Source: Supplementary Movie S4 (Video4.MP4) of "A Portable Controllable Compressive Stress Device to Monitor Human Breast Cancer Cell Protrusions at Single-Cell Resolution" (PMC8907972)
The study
The authors sandwich human breast cancer cells between transparent agarose layers, a low-adhesive surface, and stack gels on top to compress them while imaging protrusions and movement live.

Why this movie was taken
To follow individual MDA-MB-231 cells in one field under 0.24 mmHg (three top gels; the file label reads "3 gel_GFP non_treat", probably meaning no drug). Green is GFP, most likely the actin-GFP reporter used in the study. This is a screen recording of NIS-Elements software: image window at left, tracking graph at right (speed in µm/s, left axis; acceleration, right axis; time along the bottom). Two cells are outlined and marked with crosses, yellow and magenta, matching the graph traces. The sequence covers 92 minutes at about 1 min intervals, 20x objective; playback may restart, so read the on-screen time. Cursor, menus and a TeamViewer pop-up are not data.

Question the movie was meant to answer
How do individual compressed cells behave over time, and could any displacement be explained by sideways drift of the stacked gels?

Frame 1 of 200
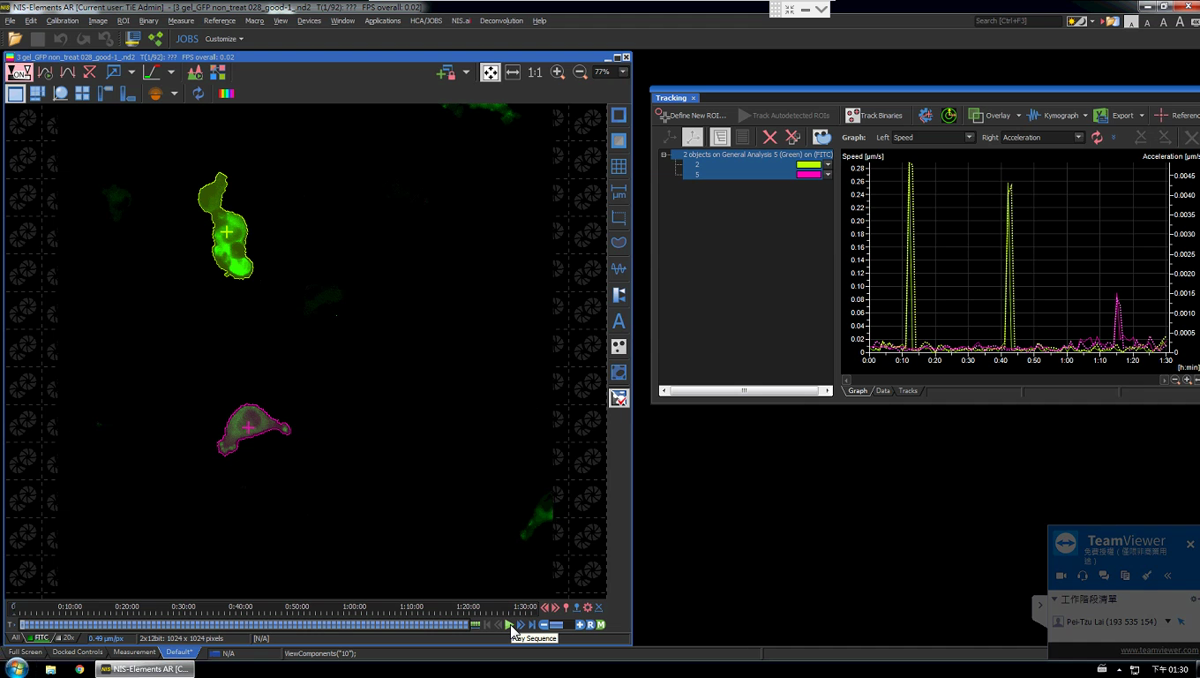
These are MDA-MB-231 cells, mesenchymal-like breast cancer cells that normally crawl by polymerising actin into protrusions, anchoring them, and pulling the body forward with actomyosin. Here they are held between soft agarose layers that offer little adhesion, under 0.24 mmHg, so any advance must rely on weak grip, friction against the gel or changes in shape. The reporter is actin-GFP: the study's Movie S1 shows the magenta cell again without the overlay and is described as actin-GFP. Its diffuse pool fills the cytoplasm and leaves the nucleus dark.

The magenta-outlined cell is spread and arched around a dark, round nucleus, with two processes whose tips shine up to about twice as brightly as the body. Such bright rims fit actin assembly at two small lamellipodia-like feet, so the cell is two-ended rather than clearly polarised. The yellow outline holds a bright, lumpy body with dark rounded regions (nuclei or vacuoles) joined by a narrow neck to a much dimmer lobe. That contrast suggests two touching cells, though one cell with a broad protrusion remains possible.

The graph already summarises the whole recording. Both objects mostly stay near 0.01 µm/s, a plausible crawling speed. The yellow spikes near 0.25–0.29 µm/s imply about 15–17 µm in one minute, too fast for ordinary crawling and probably centroid jumps as the outline gains or loses a part. The magenta peak comes separately, whereas gel drift should shift both cells together.

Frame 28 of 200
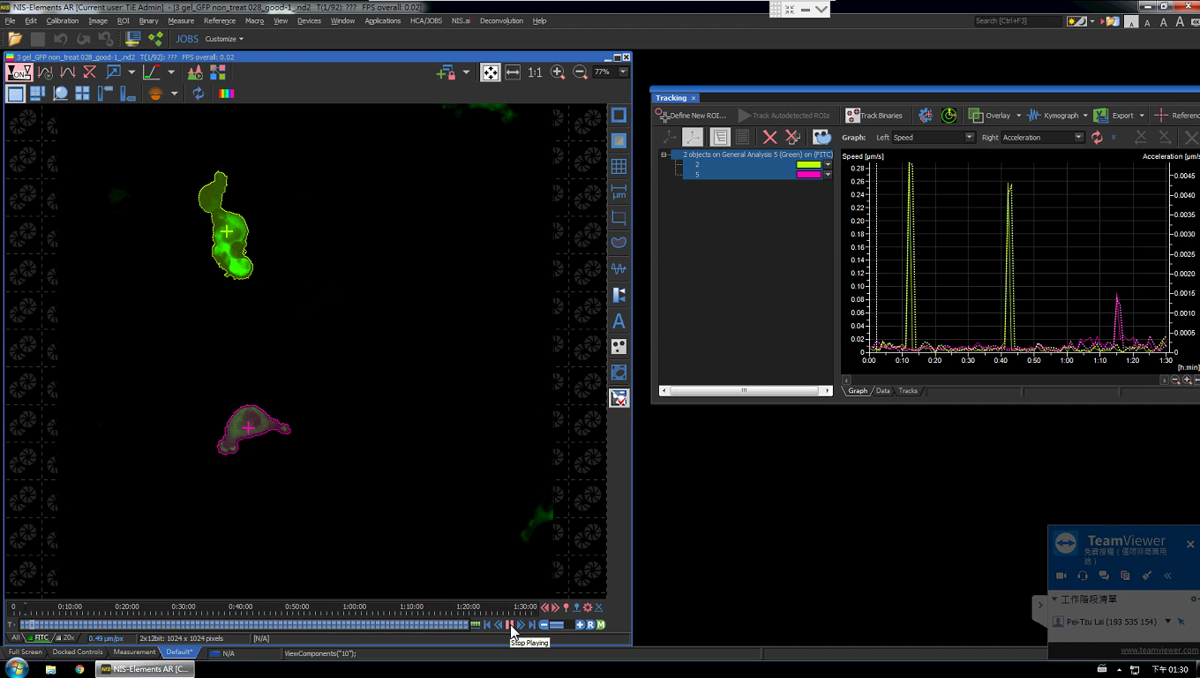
Both outlined cells hold their ground over the first couple of minutes. The magenta cell keeps its arched body and both processes, with neither tip measurably advancing or retracting, so any actin assembly at the tips is probably balanced by retrograde flow and contraction, or failing to grip the agarose. Its tips do reorganise: the actin rim of the broader foot gathers into two bright patches around a darker gap, and the compact bright spot in the thinner tip fades by about a third while the body dims by only about a sixth. Some of that dimming is shared by the field, but the extra loss at the thin tip fits local actin turnover.

The bright body in the yellow outline shows a slightly different pattern around its dark regions, which fits small internal rearrangement without translocation. The unoutlined cell at the field edge also stays in place, so there is no sign of gel drift so far. The faint cell between the two tracked ones has almost vanished; a focus change or video compression is likelier than its loss.

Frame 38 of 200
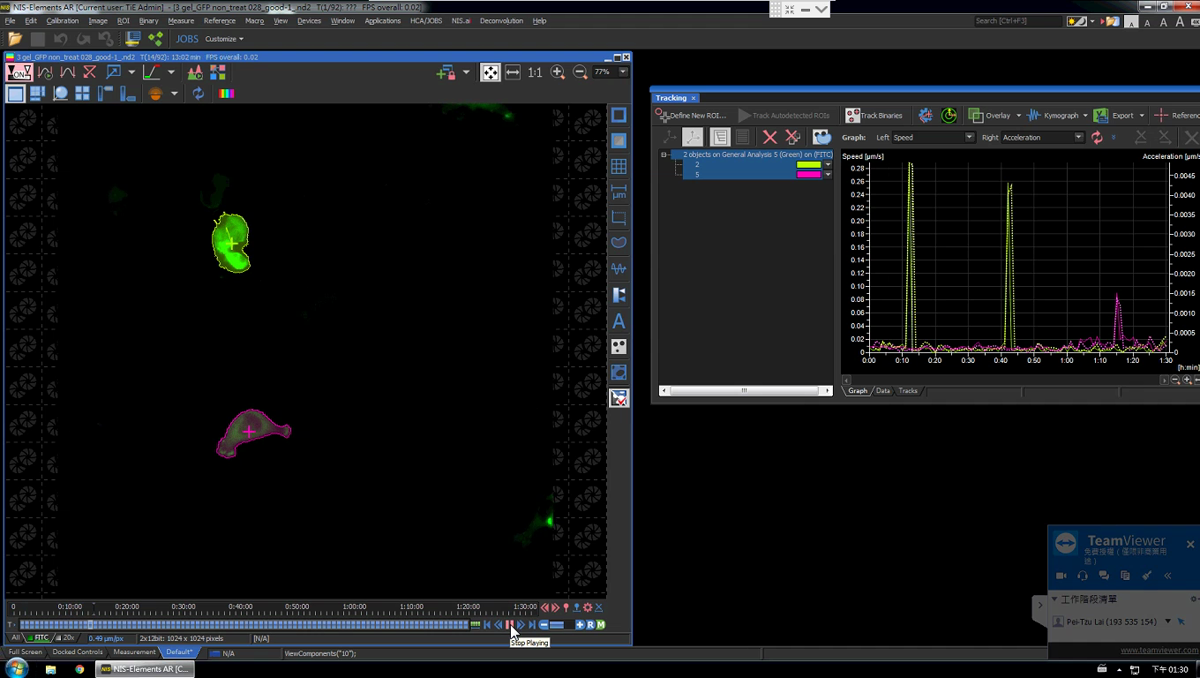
The bright cell in the yellow outline pulls itself into a more compact bean shape, its body shortening by roughly a tenth and a notch deepening on one flank, probably through cortical actomyosin contraction. Over the same minutes the neck to the dim lobe thins. By about 13 minutes the outline drops the lobe, yet the lobe's faint GFP remains where it was, so it was neither pulled in nor lost. The centre mark therefore jumps toward the bright body with little real movement, which matches the first yellow spike and confirms that it is a segmentation artefact. The lobe staying put favours a second, dimmer cell, though a thin extension is still possible.

The cell cut off by the right field edge keeps its foot out and fans it a few micrometres farther into the field. The bright spot that appears at the margin lies in its cell body beside the dark nucleus, so it is probably thickening cytoplasm or more of the body coming into view, not a withdrawal. The magenta cell's body slides about 4 µm away from the bright cell while both its tips stay where they were. A body pulled between two holding feet would do this; gel drift would carry the tips too.

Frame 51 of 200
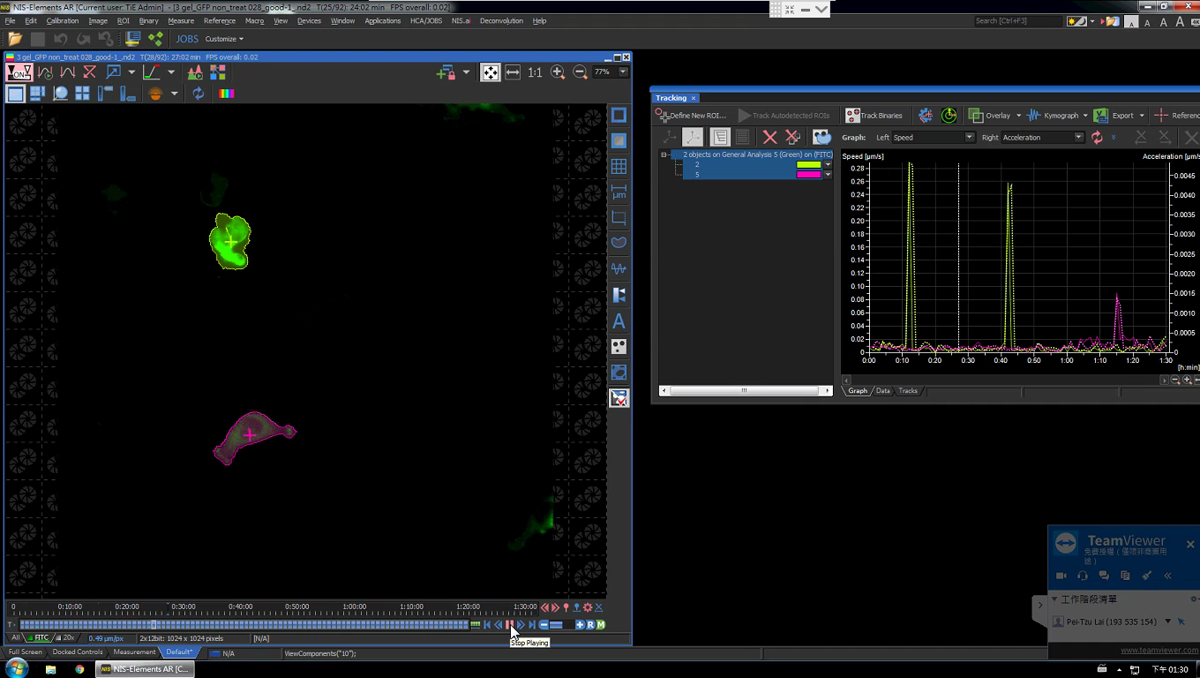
The magenta cell stretches along its long axis: over about 14 minutes its thin process lengthens by about 6 µm and its broader foot reaches outward by about 7–8 µm and tapers. The tips move apart while the cell centre drifts about 3.5 µm sideways, farther from the bright cell, so this is probably actin-driven protrusion at both ends without one winning as a leading edge. Weak grip on the agarose could prevent that extension from becoming travel along the axis. Sideways gel drift would move both tips the same way.

A dim, rounded knob now appears within the yellow outline, on the side facing the separate faint lobe. Its outline begins as a thin hooked spur and fills in within a few minutes, then persists. It could be a GFP-poor protrusion or a neck remnant newly captured by segmentation. Persistence for about ten minutes argues against a typical short-lived bleb.

The edge cell keeps extending: its foot pushes about 8 µm farther into the field, while the bright patch beside its nucleus fades back, so that patch was a transient thickening or cluster and the cell is protruding, much as the magenta cell is.

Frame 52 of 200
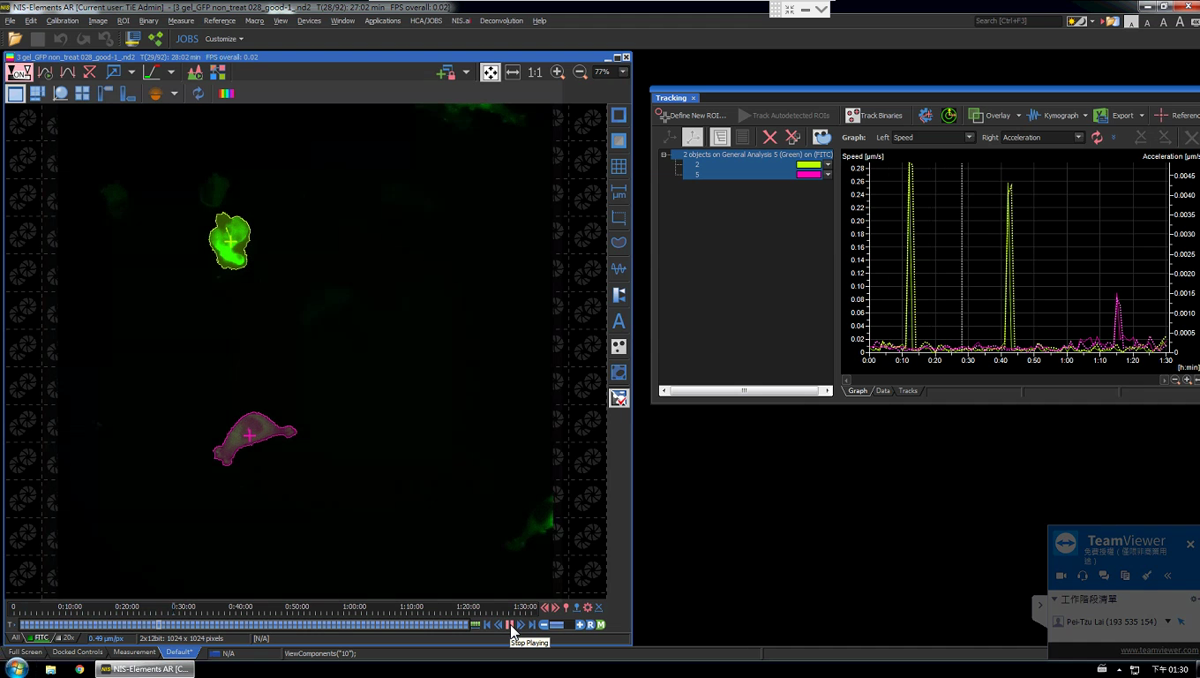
Neither tracked cell changes measurably over this minute (about 27 to 28 minutes on the clock). The magenta cell keeps its elongated, two-ended shape and its centre stays put, so its opposing processes are still held without either becoming a leading edge. The bright yellow-outlined body also holds its place, and its dim knob persists with only outline-level differences.

The faint cell between them, which had seemed to vanish, is dimly visible again as the weakest signals return across the whole field at once. Cells would not regain GFP together within a minute, so this is probably a video-compression refresh, and the cell was most likely there all along with very little reporter. The dim lobe above the bright body likewise now reads as a rounded, complete shape rather than a patch with a curved rim, which modestly favours a separate low-expressing cell. With no common displacement, there is still no sign of gel drift.

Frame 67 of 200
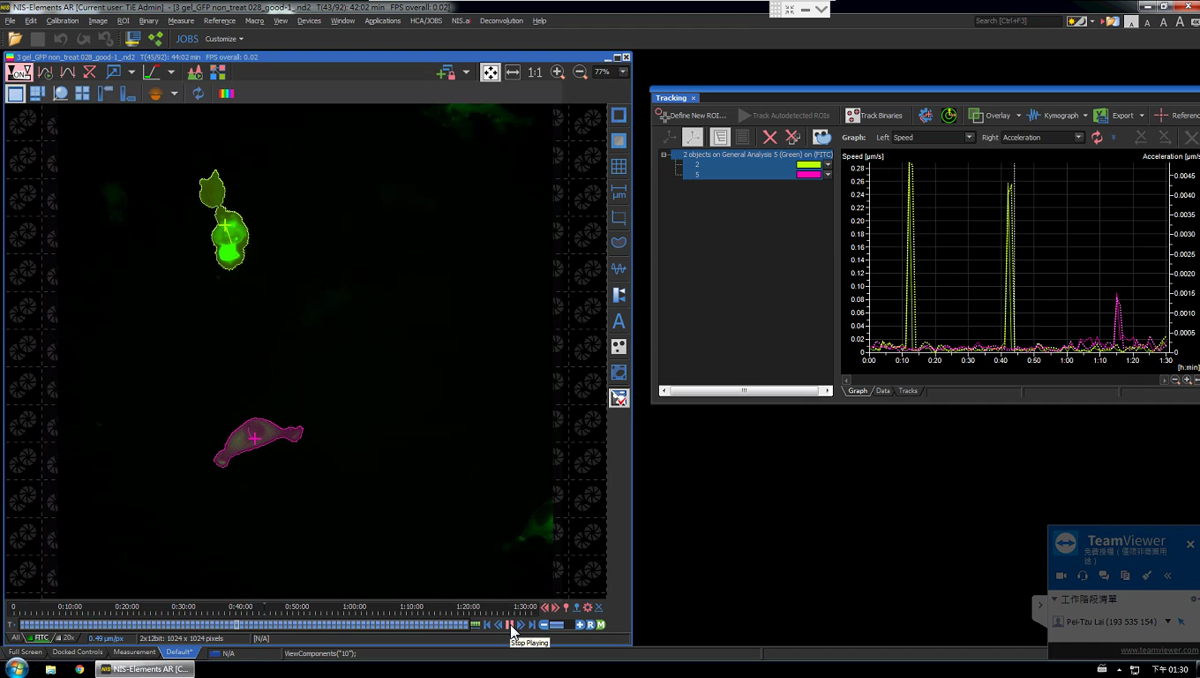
The bright cell redistributes its GFP. Over about 16 minutes (to 44 min) the signal gathers into a compact, intensely bright block at the end away from the faint lobe, while the rest rounds up around dark regions. This could be actomyosin contraction or actin accumulating there, but a thicker region would look the same, and saturation hides detail. Meanwhile the dim knob creeps a few micrometres toward the lobe until a narrow bridge joins their outlines. The lobe itself has not moved, so the centre mark's sudden jump and the second yellow spike again reflect segmentation regaining it, helped by a small real extension. Whether the bridge is cell contact or continuous cytoplasm remains unclear.

The magenta cell's thin process advances about 6 µm and its centre follows by a similar amount, while its broader end stays extended. The thin side may be starting to lead, probably through protrusion against weak grip. The edge cell's far tip stops advancing and its process thins to a faint strand with a bright spot at its base, as if stretched or losing content. The lobe stays put, arguing against gel drift.

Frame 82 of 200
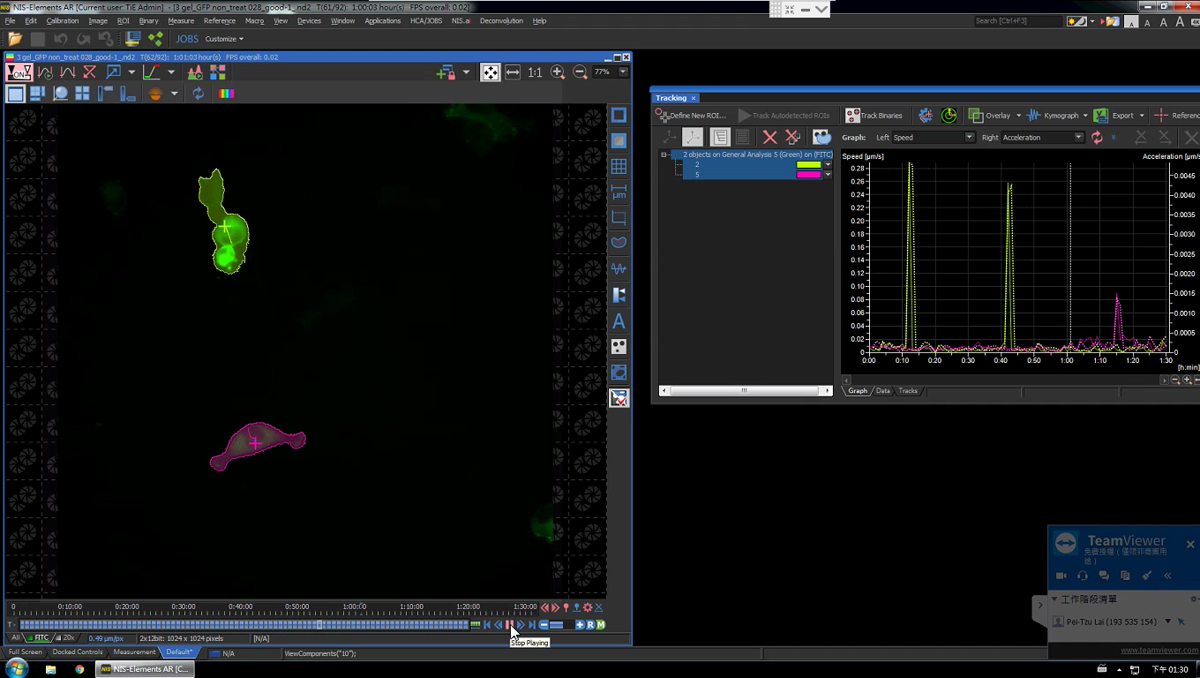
The dim lobe and the bright cell consolidate their connection: over about 17 minutes (to 61 min), the narrow bridge widens into a broad neck, mostly in the first half, while the lobe's far tip stays put. The sharp drop in brightness where the neck meets the bright body persists, so free cytoplasmic mixing seems unlikely. A dim cell spreading against its neighbour fits better, although the outline's fill tint hides the true boundary. The bright GFP block contracts into a rounder spot below a distinct waist, giving two rounded compartments. They could be lobes of one cell shaped by cortical tension or two closely apposed cells; no division is visible.

The magenta cell stretches 2–4 µm further at each end, and one tip swells into a knob. Its centre moves about 5 µm across its long axis, away from the bright cell, with no net shift toward either tip. My suggestion that the thin side was starting to lead now looks weak: the two ends are still competing. The edge cell, which had been extending until about 40 min, loses its thin process and in the last few minutes pulls its margin some 15 µm outward, probably a rear or side process releasing. These differing movements remain inconsistent with shared gel drift.

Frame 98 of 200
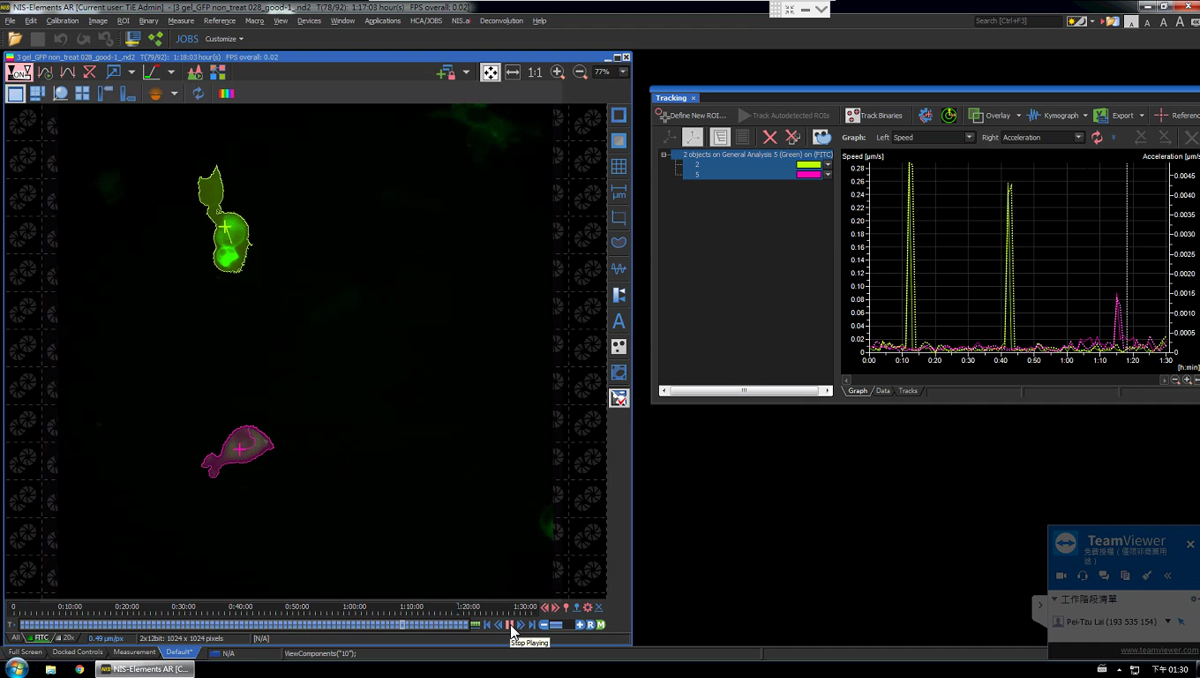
The magenta cell loses its two-ended symmetry. From 61 to about 77 min, the process with the knobbed tip deflates into a taper and shortens slowly, then disappears within the last few minutes, leaving only a pointed corner on a fuller body. This resembles a trailing process losing its grip and being pulled in by actomyosin, although a very thin, dim remnant could have fallen below detection. Meanwhile the body creeps several micrometres the other way and the opposite tip forks and pushes outward, so that end now probably leads. The magenta speed peak, near 0.09 µm/s or about 5 µm in a minute, coincides with the loss, so it mostly reflects a shape change rather than whole-cell travel.

The bright cell stays in place, which rules out shared gel drift as the cause. Its intense GFP patch becomes blockier, while the neck to the dim lobe narrows again and the lobe's far tip sharpens; the broad connection was not lasting consolidation.

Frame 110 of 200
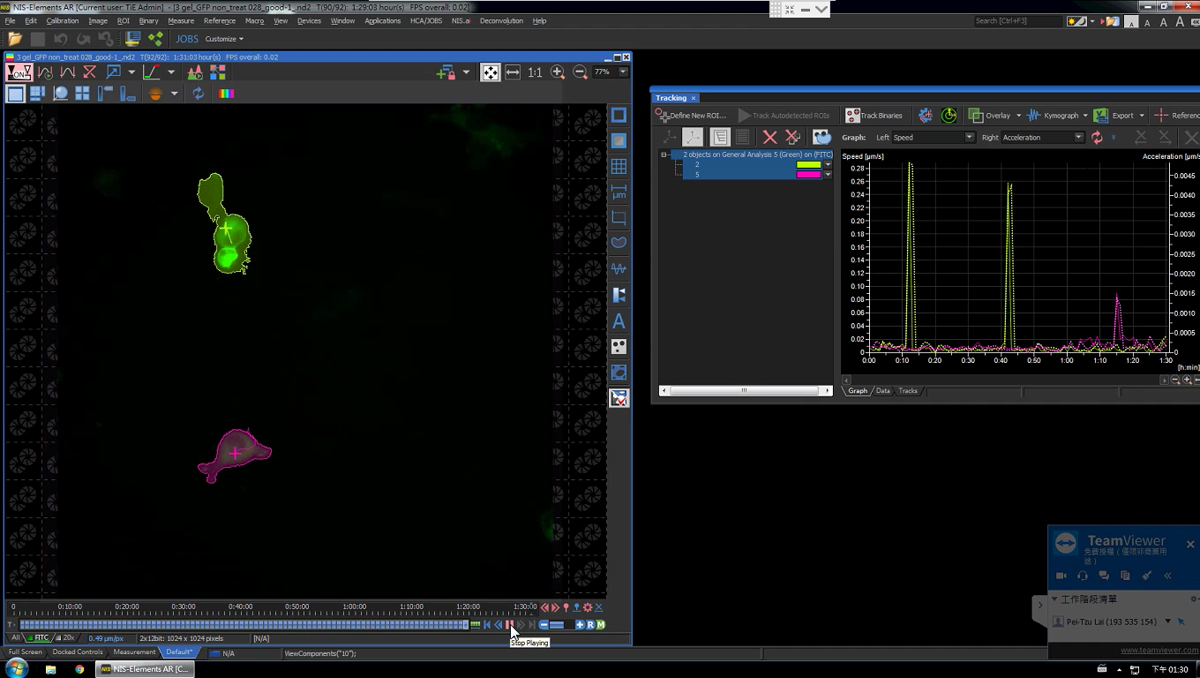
The magenta cell now travels along its axis toward its forked end: from about 78 to 91 min, that tip advances about 4–5 µm, its two toes change shape, and the body with its nucleus follows by roughly 10 µm, most of it in the first six or seven minutes. The opposite corner is drawn in by about 7 µm over that burst, consistent with front protrusion coupled to rear contraction, supporting the forked end as the leader. In the last few minutes, however, the body stalls and a blunt lobe bulges from that trailing corner as GFP-bearing cytoplasm refills it. Its slow growth, a few micrometres in as many minutes, suggests renewed actin-driven protrusion more than a pressure-driven bleb, so polarity is probably not firmly locked.

The dim lobe loses its pointed tip and rounds off after about 82 min, so the sharpening was transient, and its neck to the bright cell stays narrow. The bright cell's outer flank grows ragged, perhaps from small protrusions, although a flickering threshold could do the same. Its centre stays put while the magenta cell advances, so uniform sideways gel drift cannot explain that advance.

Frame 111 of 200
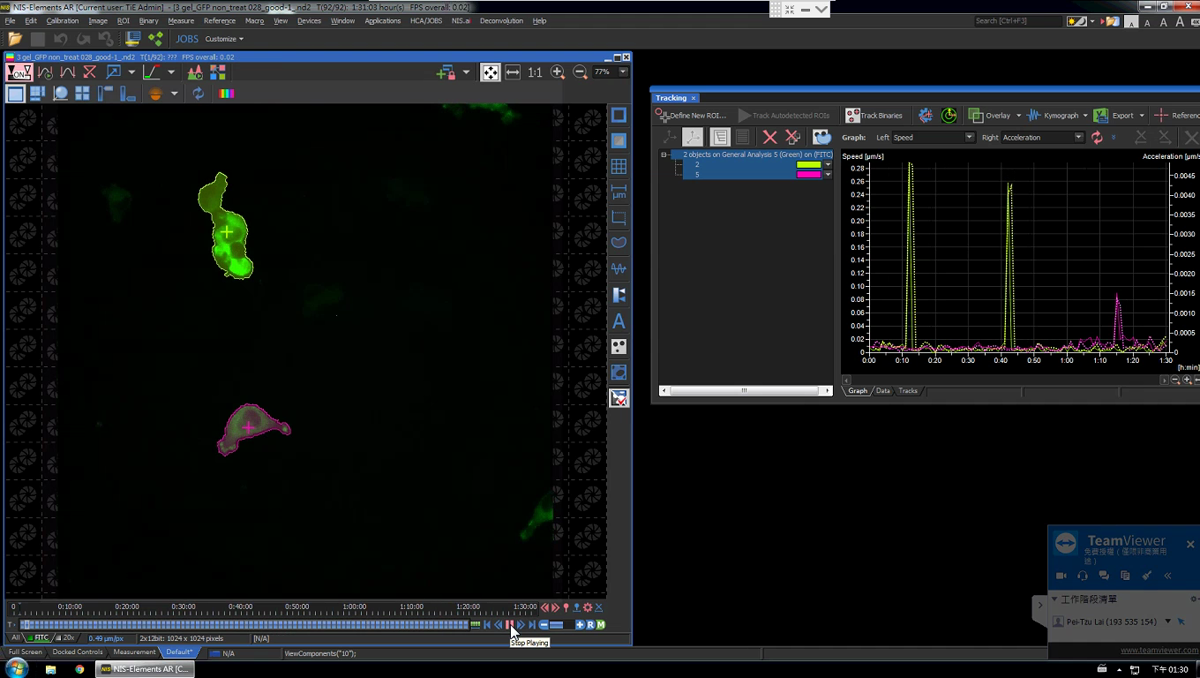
The cells do not snap back in a minute: playback has restarted at the first time point, so this jump shows no new biology, but it does put the start beside the end, about 91 minutes later.

Over the recording, the magenta cell carries its whole body, dark nucleus included, about 28 µm, averaging about 0.005 µm/s. It does so in two legs. For the first hour or so it slides sideways, across its long axis and away from the bright cell, by roughly 17 µm with both feet extended; only after its thin process gives way does it turn and travel roughly another 17 µm along its axis toward the forked end. That is true, slow migration, probably from protrusion and contraction working with limited grip. A speck of debris beside the cell stays fixed within about 1 µm, so the image itself has not shifted. The bright cell's body stays within a few micrometres of its origin while shortening and gathering its GFP differently, and the dim lobe beside it barely moves. The cell at the right edge withdraws outward, the one at the top edge spreads tens of micrometres into the field, and a faint cell beyond the dim lobe moves about 18 µm largely opposite to the magenta cell's first leg.

Such unequal displacements in different directions argue against uniform gel drift as the main cause, though small or local gel slippage cannot be excluded.

